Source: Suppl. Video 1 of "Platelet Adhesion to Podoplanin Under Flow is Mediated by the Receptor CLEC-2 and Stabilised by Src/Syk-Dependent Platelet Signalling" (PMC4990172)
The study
The authors perfuse human or mouse blood through flow channels coated with cultured human lymphatic endothelial cells (LECs), which carry the surface protein podoplanin, or with recombinant podoplanin. They examine how platelets, which carry the podoplanin receptor CLEC-2, interact with these surfaces, and test the role of signalling inside the platelet.

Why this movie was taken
To follow platelets on LECs in real time under different drugs. Heparinised human whole blood was incubated for 10 min with FITC-conjugated antibodies to CD41 and CD42b (platelet markers, shown in greyscale) and a drug or vehicle, then perfused over a LEC monolayer at a shear rate of 50 s-1. Fluorescence microscopy, 20x objective, one image every 500 ms for about 1 min; clock printed in each panel. Four panels: upper left, vehicle; upper right, 9 µM Integrilin (blocks integrin αIIbβ3); lower left, 10 µM dasatinib (Src kinase inhibitor); lower right, PRT060318 (Syk kinase inhibitor; probably 30 µM, the caption is cut off). Scale and flow direction are not stated.

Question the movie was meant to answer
How do platelets behave on the LEC surface over time, and does this differ between the four treatments?

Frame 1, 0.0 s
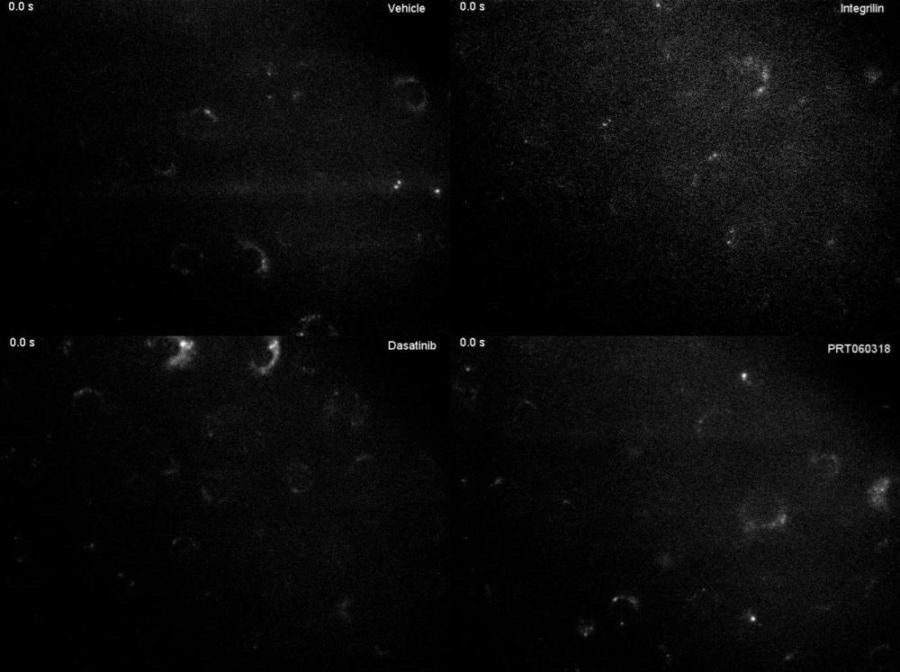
The system is a platelet–lymphatic endothelium interface under slow flow: LECs display podoplanin, and platelets carried past in whole blood can bind it through CLEC-2. In other work, ligand-clustered CLEC-2 signals through Src-family kinases and Syk to PLCγ2, which raises calcium and switches integrin αIIbβ3 into its fibrinogen-binding form, so platelets can hold on firmly and recruit one another. Heparin limits thrombin while leaving calcium available. The drugs cut this chain at Src (dasatinib), at Syk (PRT060318) or at the integrin itself (Integrilin), asking whether capture by podoplanin needs the platelet to respond, or whether the receptor–ligand bond suffices.

At 0.0 s the LEC surface is nearly bare of platelets in all four panels. Only scattered compact points, such as a close pair and a single point under vehicle and two bright points with the Syk inhibitor, look like CD41/CD42b-labelled platelets, and one frame cannot say whether they are attached or passing. The crescents and rings are too large for single platelets; they are probably LECs themselves, with perinuclear autofluorescence or nonspecific antibody curving around dark nuclei. These differ between panels before much binding, so they should not be read as drug effects.

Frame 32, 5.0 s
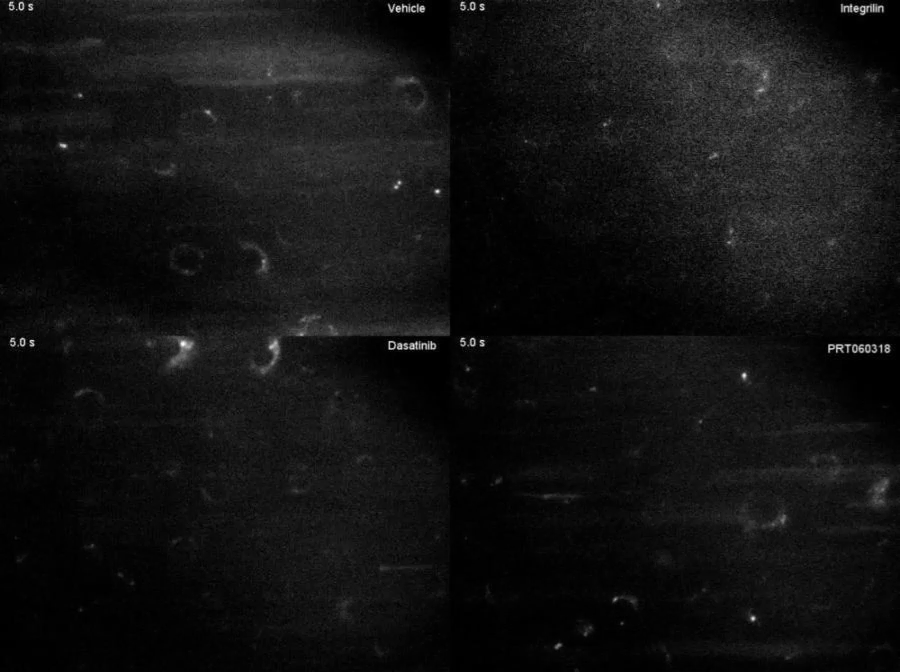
Flowing blood is now delivering platelets to the LEC surface, and a few touch down, with no accumulation yet. Labelled platelets crossing the field during an exposure smear into streaks along the flow axis under vehicle and the Syk inhibitor, and more faintly with dasatinib. The broad, diffuse streaks are probably platelets above the focal plane, and the short, sharp ones slower platelets near the wall.

The pair and single point under vehicle and the two points with the Syk inhibitor have not moved in 5 s, so these platelets are attached. Contact can also be brief: under vehicle one bright platelet is present only at 3.0 s, while two others have appeared by 5.0 s. With Syk blocked, one platelet holds from 2.5 to 4.5 s, edging along the flow axis, and is gone by 5.0 s, whereas a newcomer seen at 4.0 s is still there. Initial capture, probably by CLEC-2–podoplanin bonds, may therefore not need Syk. Integrilin shows no arrivals or streaks, but its LECs and background dim together from about 2.0 to 3.5 s, so detection changed there. Its background then rises, perhaps as labelled blood reaches this channel later; the four clocks may not start at the same stage of perfusion. The rings stay fixed, supporting their LEC origin.

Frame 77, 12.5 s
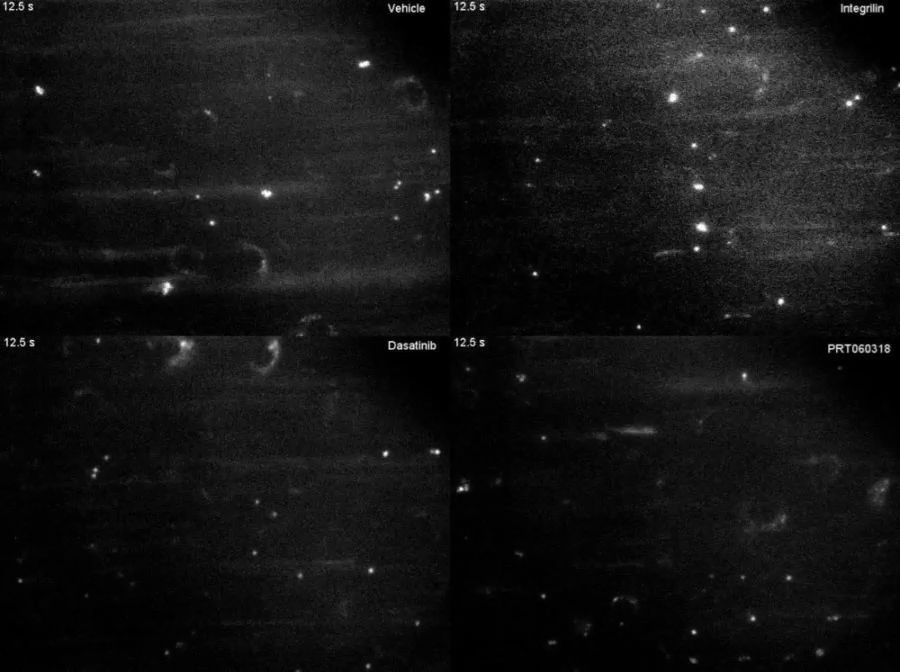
Platelets are now being captured faster than they leave, so separate adherent platelets and small groups dot the LECs in all four panels. Under Integrilin, which showed no clear arrivals before, several platelets have held for seconds, one since 7.5 s. These contacts therefore do not visibly need αIIbβ3, and CLEC-2–podoplanin bonds are the likely tether, although Src and Syk can still signal there. Platelets also hold with dasatinib and the Syk inhibitor, which favours capture without this signalling, provided the drugs blocked it fully.

Attachment looks dynamic. Under vehicle, a small group lands by 6.0 s, stretches along the flow axis by 9.0 s and then loses a platelet, which slides leftward and holds again by 12.0 s while the rest of the group stays. With Syk blocked, a bright small group caught at 6.0 s creeps slowly leftward; one platelet has probably left it by 12.0 s, and the rest is drawn into a streak at 12.5 s as its bonds let go. Both movements point to leftward flow. Whether the drugs weaken firm holding cannot be judged from so few events. Dasatinib's adherent platelets remain mostly small and single; Integrilin's larger spots may be small groups or simply appear brighter.

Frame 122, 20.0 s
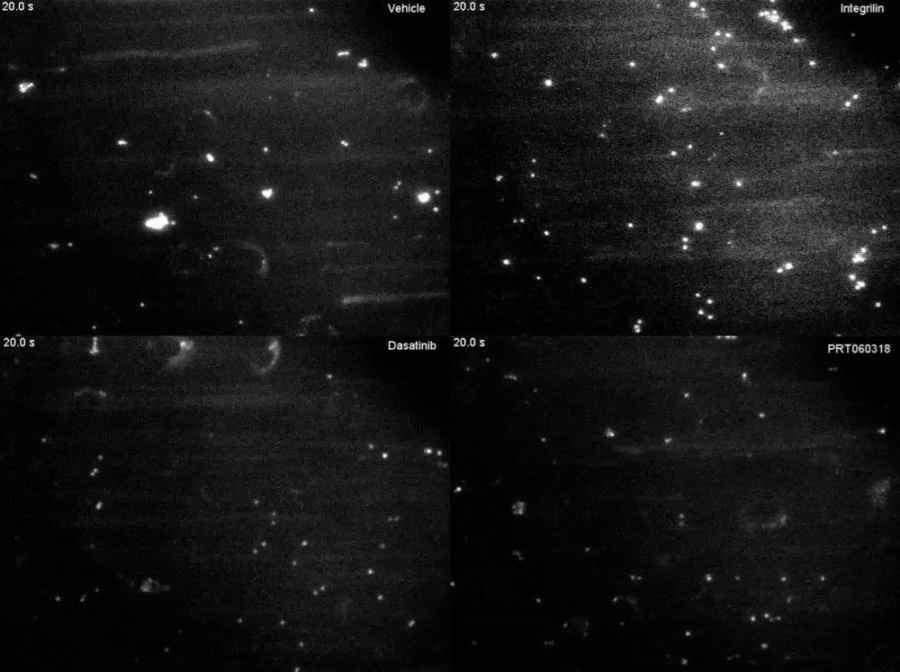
Capture now outpaces loss on every LEC monolayer, so the number of held platelets roughly doubles whether or not Src, Syk or αIIbβ3 is inhibited. Integrilin gains most in number, mostly as separate points, which strengthens the case that tethering does not need the integrin.

Vehicle alone gains a large aggregate. It is absent at 16.5 s and full-sized at 17.0 s, so it probably formed upstream or in the blood and was caught whole. It stops just downstream of a spot where one platelet had been held since about 10.0 s; that platelet is no longer in place and a single platelet now trails the aggregate, probably the same one, so it may have hooked the aggregate and been pulled along. The aggregate then creeps leftward past fixed neighbours and slows, probably as bonds break at its rear and re-form ahead under drag. A bright platelet under Integrilin creeps too, so slow translocation does not need αIIbβ3. Signalling may support aggregation, but one aggregate in one field cannot show that.

Holding remains reversible: vehicle's group beside the LEC rings at 12.5 s is gone by 13.5 s. With Syk blocked, the streaked group is caught again by 13.0 s a short way downstream and holds, so release here leads to sliding and recapture.

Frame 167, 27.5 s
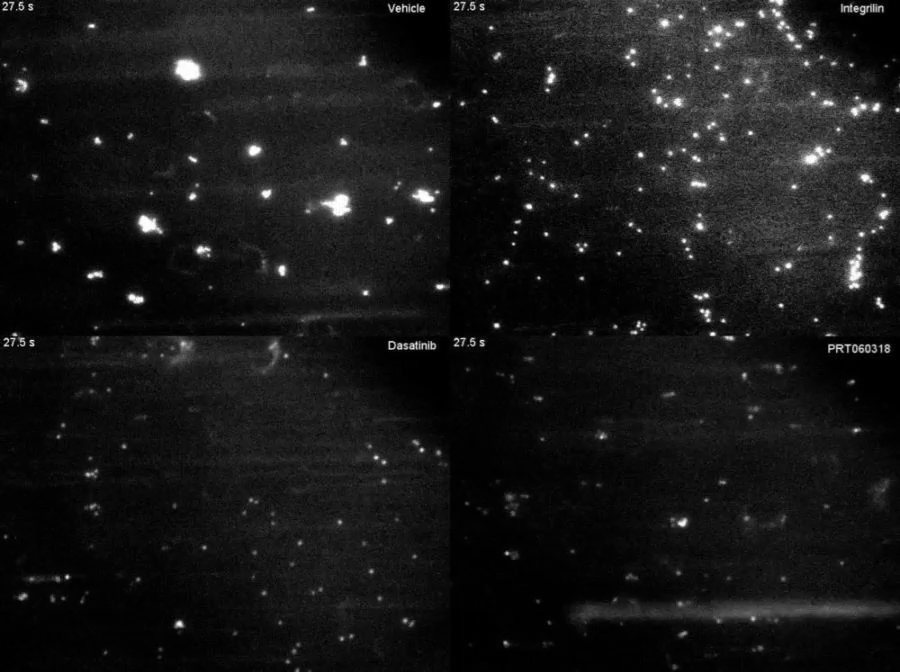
Vehicle platelets already held on the LECs now appear to catch aggregates from the blood. Bulky aggregates keep landing whole, and most stop on or beside a held platelet: one covers a single platelet at 22.5 s, a larger one lands on a short row of platelets at 24.0 s, and another stops beside a held platelet at 27.5 s. Full size within one 0.5 s interval rules out platelet-by-platelet growth. A group at 25.5 s settles where none had been visible, so a held platelet is not essential. Mobility varies: the 22.5 s arrival barely creeps, whereas the 24.0 s one lurches far downstream after 26.0 s, probably as many bonds fail together.

With αIIbβ3 blocked, held platelets rise by about 70%. This fits podoplanin capture continuing while fibrinogen bridging between platelets is prevented. The crowded column complete by about 21.5 s fills platelet by platelet and may be tethered along an LEC edge.

Dasatinib's small single platelets rise by a similar proportion from a smaller start. With Syk blocked, arrivals still exceed losses, so accumulation continues, by about half. One bright group there slides leftward between 25.0 and 26.0 s, stops beside a held pair and holds. Losses are frequent there, so weaker retention is possible.

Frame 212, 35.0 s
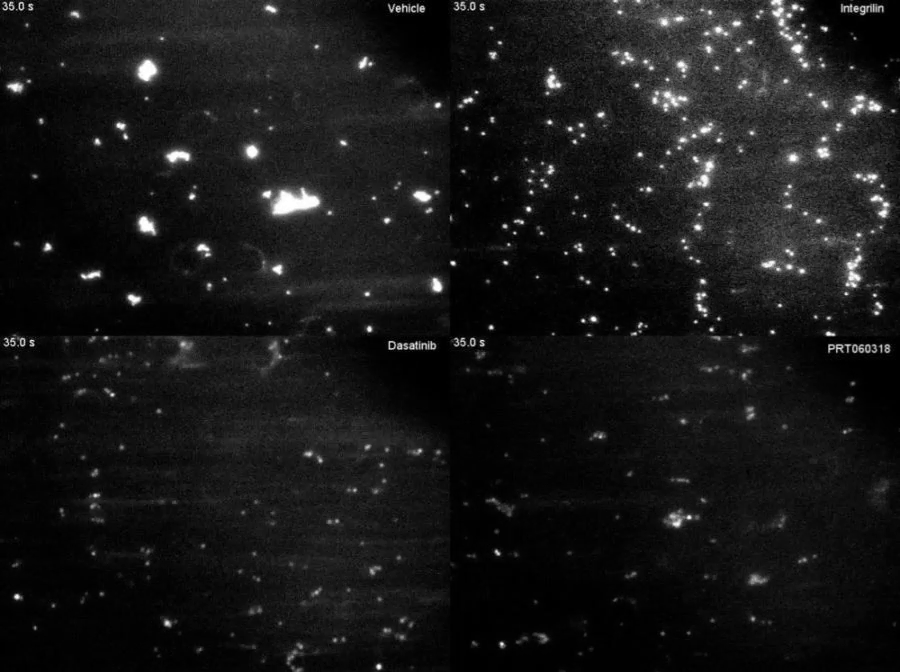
Vehicle platelets continue to catch preformed groups, so aggregates enlarge on the LECs as well as landing whole. The large central aggregate more than doubles its area between 30.5 and 31.0 s, too abruptly for single-platelet addition; another aggregate probably joined it, plausibly through αIIbβ3–fibrinogen bridges. The combined mass then creeps leftward past fixed neighbours. A further aggregate streaks in at 29.0 s, lodges over a small group already there by 29.5 s and holds, while the upper one lurches downstream by 28.5 s and then almost stops, as if new bonds caught it.

With αIIbβ3 blocked, captured platelets rise by another half but stay mostly discrete, many in rows across the flow that may follow LEC borders or podoplanin-rich areas. Dasatinib's small platelets also keep rising, by about a third.

With Syk blocked, a small group slides leftward from 30.0 s and settles against a held group. Another lands over a single held platelet at 34.0–34.5 s and is already sliding leftward by 35.0 s. Syk inhibition therefore does not abolish small groupings or their capture beside held platelets, though none here matches vehicle's bulky aggregates.

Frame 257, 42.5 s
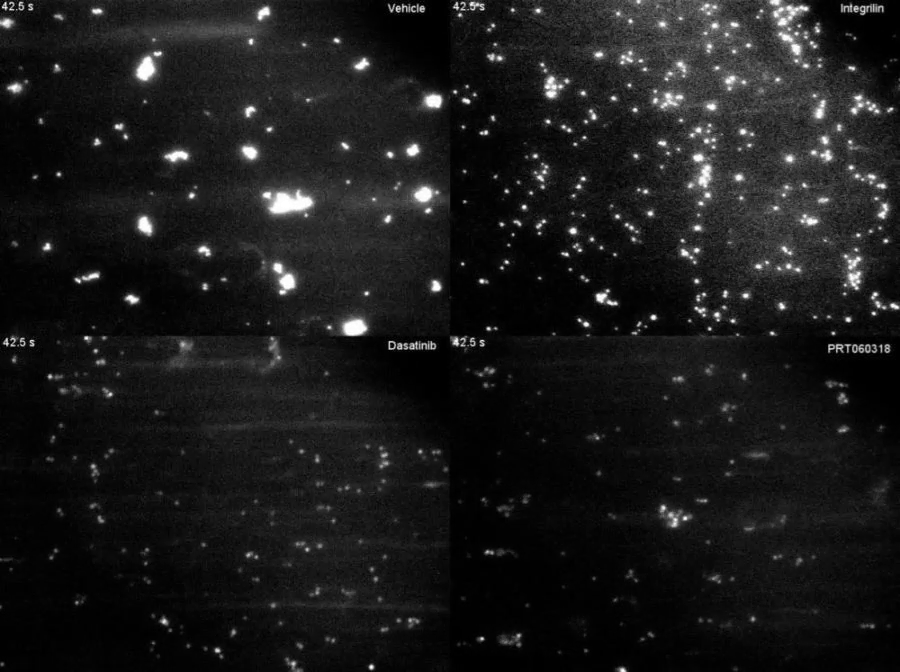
Aggregate capture now dominates under vehicle, with held platelets acting as catch points. One aggregate lodges over a single held platelet at 35.5 s and enlarges abruptly at 39.5 s; another covers a single platelet at 38.0 s; a bulky mass covers a held group at 41.5 s. Another streaks in at 39.5 s, slides leftward against small held groups by 41.0 s and stops. An aggregate at the upstream side swells between 40.5 and 41.0 s. Activated αIIbβ3 bridging fibrinogen between platelets probably makes these joins. The large central aggregate creeps only slightly, perhaps as more bonds anchor it.

With αIIbβ3 blocked, single platelets keep accumulating, but a small compact group arrives whole between two held sites at 40.5 s and stays, so grouping is reduced rather than absent.

Dasatinib's small platelets still increase, but a bright group that touches down at 35.5 s smears by 36.0 s and leaves only small remnants by 37.0 s. With Syk blocked, a bulky group lands over small held platelets at 39.5 s, slides leftward off them and is gone by 42.0 s, while the central group stays with its platelets distinguishable. Both kinase inhibitors thus still permit preformed groups to be caught; here those groups fail to hold, whereas vehicle's do, which suggests signalling supports anchorage, though each drug has only one field.

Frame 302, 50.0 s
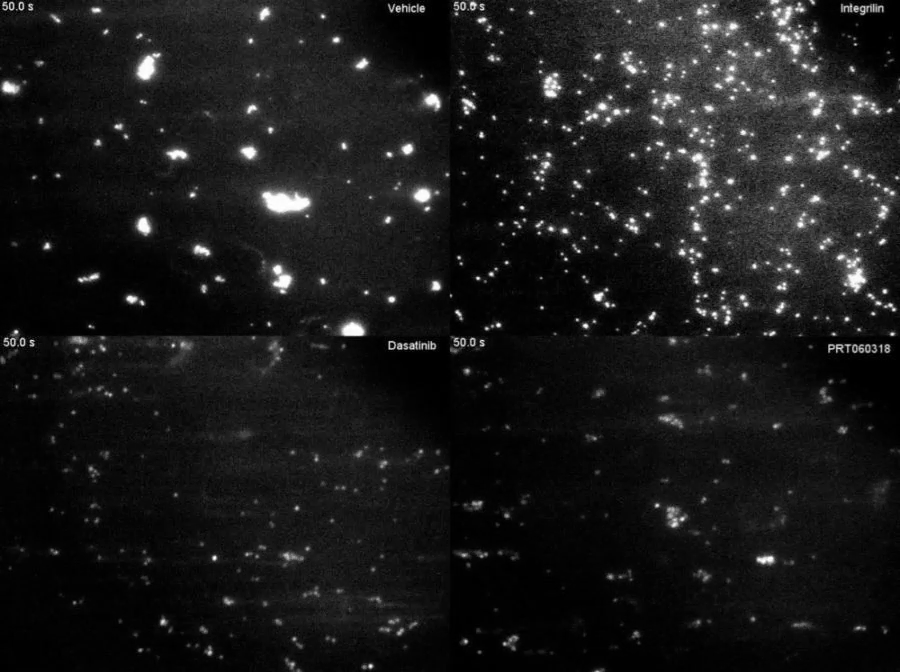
Vehicle aggregates now consolidate more than they multiply, with few new bulky arrivals. The large central aggregate merges with a small group at its downstream end by about 48.5 s without gaining total area, and creeps only slightly leftward, so tightening is likelier than growth; αIIbβ3-linked contraction could do this. The aggregate at the downstream edge roughly doubles in area from 45.0 s, and a small group near the LEC rings gains material at 49.0–49.5 s.

With αIIbβ3 blocked, capture continues, and arcs of separate platelets now look like LEC outlines, perhaps marking junctions where podoplanin or slower near-wall flow favours tethering. One loose row near the upstream side brightens into a compact group between 43.5 and 46.0 s and holds, so some clustering survives, possibly by crowding on the LECs or incomplete blockade.

Dasatinib's small platelets turn over with little net gain. With Syk blocked, a streak at 48.5 s and a bright group downstream on the same line at 49.0 s suggest a sliding group caught, beside a held pair; it holds to 50.0 s. The central group also remains together, so platelets without Syk activity can cohere for many seconds.

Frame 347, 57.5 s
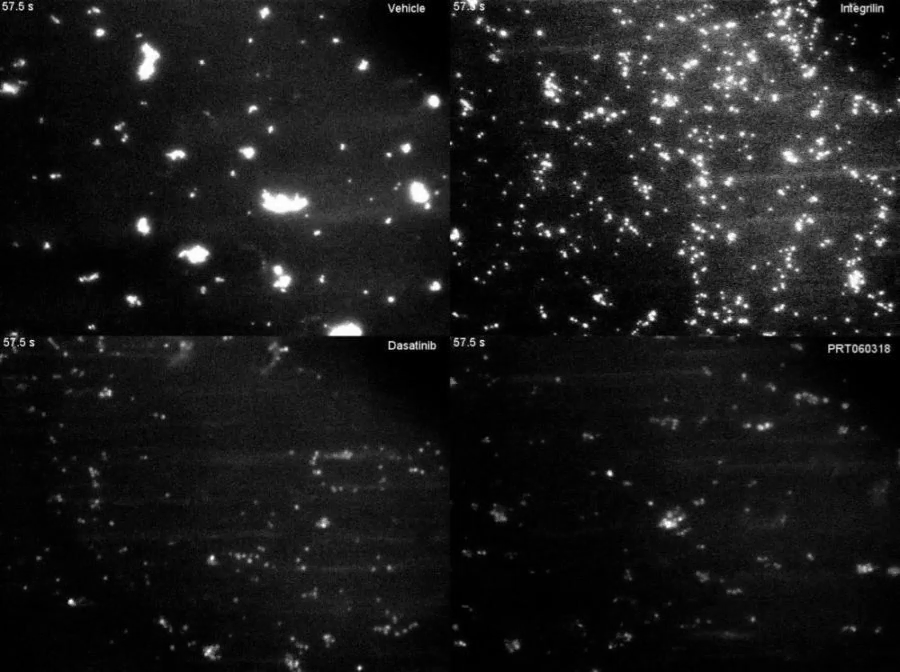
Vehicle platelets now build mainly on sites already occupied. An upstream aggregate swells abruptly at 51.5 s and a small group near the LEC rings becomes bulky at 52.0 s, while the upper aggregate lengthens more gradually. The abrupt steps imply joining by preformed groups, probably through αIIbβ3–fibrinogen bridges. The central mass barely moves, so it is now well anchored.

With αIIbβ3 blocked, a stretched-out group appears by 55.0 s, compacts slightly downstream by 56.0 s and holds. Some platelet–platelet cohesion therefore persists, yet most captured platelets remain separate.

Dasatinib's platelets form a loose row along the flow, perhaps as weakly held ones slide and re-tether, without bulky aggregates.

With Syk blocked, the bright group caught at 49.0 s creeps downstream and leaves between 52.0 and 52.5 s, yet the pair it had landed beside remains on the LECs: the group's bonds failed, not the pair's. Another bright group, held from 53.0 s, smears at 55.5 s and is gone as the central group downstream brightens by 56.0 s, probably having joined it. Across these single fields, capture tolerates all three drugs; bulky aggregates that stay put appear only under vehicle.

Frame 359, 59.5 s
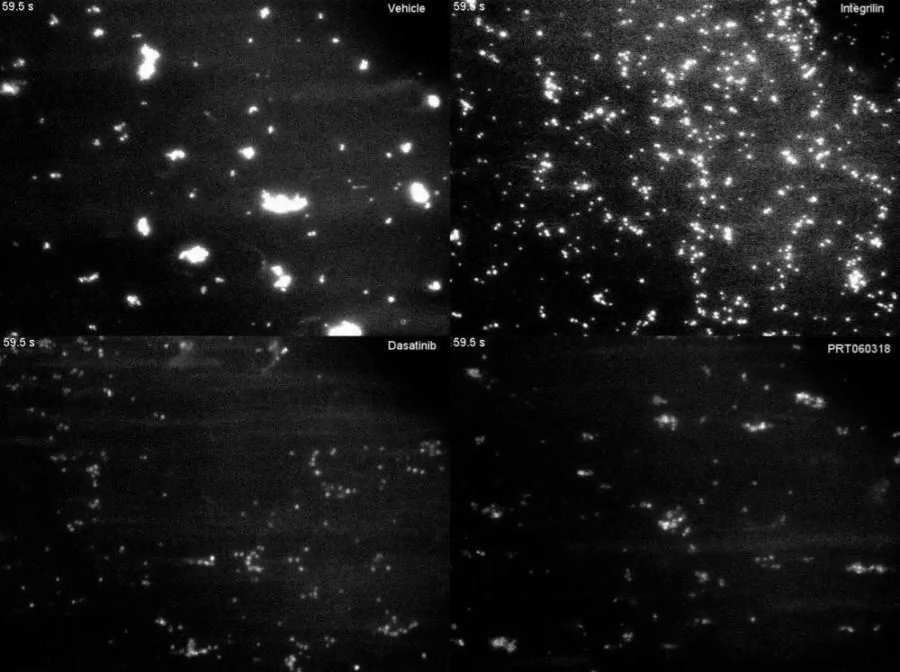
Vehicle platelets are now held firmly: the central mass and the other bulky aggregates stay in place with no clear growth, as expected if many surface bonds and activated αIIbβ3 anchor and bind them together.

With αIIbβ3 blocked, most separate platelets also hold, so this integrin is not visibly required to resist this shear; podoplanin tethers, probably strengthened by the Src and Syk signalling still available, could do so. One small group there loosens into a row between 57.5 and 58.5 s, consistent with weak cohesion.

Dasatinib's platelets keep rearranging. The upper loose row along the flow loses much of its length by 59.5 s, while a bright lower group spreads downstream, which supports weak, reversible holding of groups, though many single platelets stay put.

With Syk blocked, groups continue to gather: two brighten by 58.5 s, another tightens near the upstream edge, and a bright single platelet slides leftward by 59.0 s. Small clusters thus form readily, but their platelets remain distinguishable. Overall, capture does not visibly require signalling, whereas compact, stable aggregation probably does; one field per drug, with possibly incomplete inhibition, limits that conclusion.

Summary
Lymphatic endothelial cells (LECs) display podoplanin, which probably tethers flowing platelets through CLEC-2. In other work, CLEC-2 signals through Src and Syk, activating αIIbβ3 to bridge platelets through fibrinogen. The LECs were almost bare at 0 s and held scattered platelets under every treatment by 12.5 s. Vehicle platelets then caught bulky aggregates: one arrived whole between 16.5 and 17.0 s, and most later ones landed on or beside platelets already held, in abrupt steps. The central mass was well anchored by 50–59.5 s. With αIIbβ3 blocked, separate platelets accumulated to by far the highest number, mostly staying put. Dasatinib's small platelets accumulated steadily; many singles held, while groups smeared or formed shifting rows. With Syk blocked, platelets and groups were still caught but slid, often left and gathered into loose clusters; one bulky group landed at 39.5 s and was gone by 42.0 s.

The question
The movie answers this partly. Platelets attach under all four treatments (12.5 s), so initial capture does not visibly require αIIbβ3, Src or Syk. Later behaviour differs: vehicle holds compact aggregates, Integrilin gives many discrete, mostly stationary platelets, and the kinase inhibitors give fewer than Integrilin, in loose groups. Mobility separates Syk inhibition most clearly. After 10 s, about 60% of platelet positions were still occupied under vehicle and Integrilin, 54% with dasatinib and 31% with Syk blocked. The dasatinib difference is therefore small here. The simplest reading is that receptor binding captures platelets, Src/Syk signalling stabilises them, and αIIbβ3 packs them into aggregates. One field per drug, unknown replication, dimmer platelets in both kinase-inhibitor panels, blood possibly arriving at different times and no CLEC-2 or podoplanin block limit this, and they leave the tether's identity inferred.

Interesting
1. Integrilin platelets line up in rows and arcs (35.0–59.5 s). They may mark LEC borders rich in podoplanin, or gaps exposing matrix that binds other receptors. The pattern is fairly clear; its cause is uncertain. Staining junctions, podoplanin and matrix in the same field, and blocking CLEC-2, would distinguish these.

2. Platelets hold better with αIIbβ3 blocked than with Syk blocked, and slightly better than with Src blocked. In mouse blood on mouse LECs with αIIbβ3 already blocked, dasatinib and this Syk inhibitor both reduced adhesion, and the kinases promoted CLEC-2–podoplanin clustering on bilayers (PMC4276840), so clustering may strengthen holding here. In the companion movie on recombinant podoplanin, both inhibitors left less stable platelets, dasatinib most of all. I am confident of the Syk difference, less of dasatinib's on LECs. Tracking dwell times in replicate fields, and combining Integrilin with each inhibitor, would test it.

3. Vehicle aggregates arrive whole and mostly stop on held platelets, more often than their spacing predicts by chance. Held platelets may hook aggregates through αIIbβ3, or both may favour the same sticky LEC sites. Groups also land beside held platelets under Integrilin (40.5 s) and Syk inhibition (34.5, 39.5 and 49.0 s), so hooking may not need full signalling, whereas staying does. Abrupt group arrivals also occur on recombinant podoplanin, so upstream LECs are not needed to form them; they may arise on podoplanin or pre-exist in the blood. Imaging the inlet, and perfusing the same blood over a podoplanin-free surface, would tell.

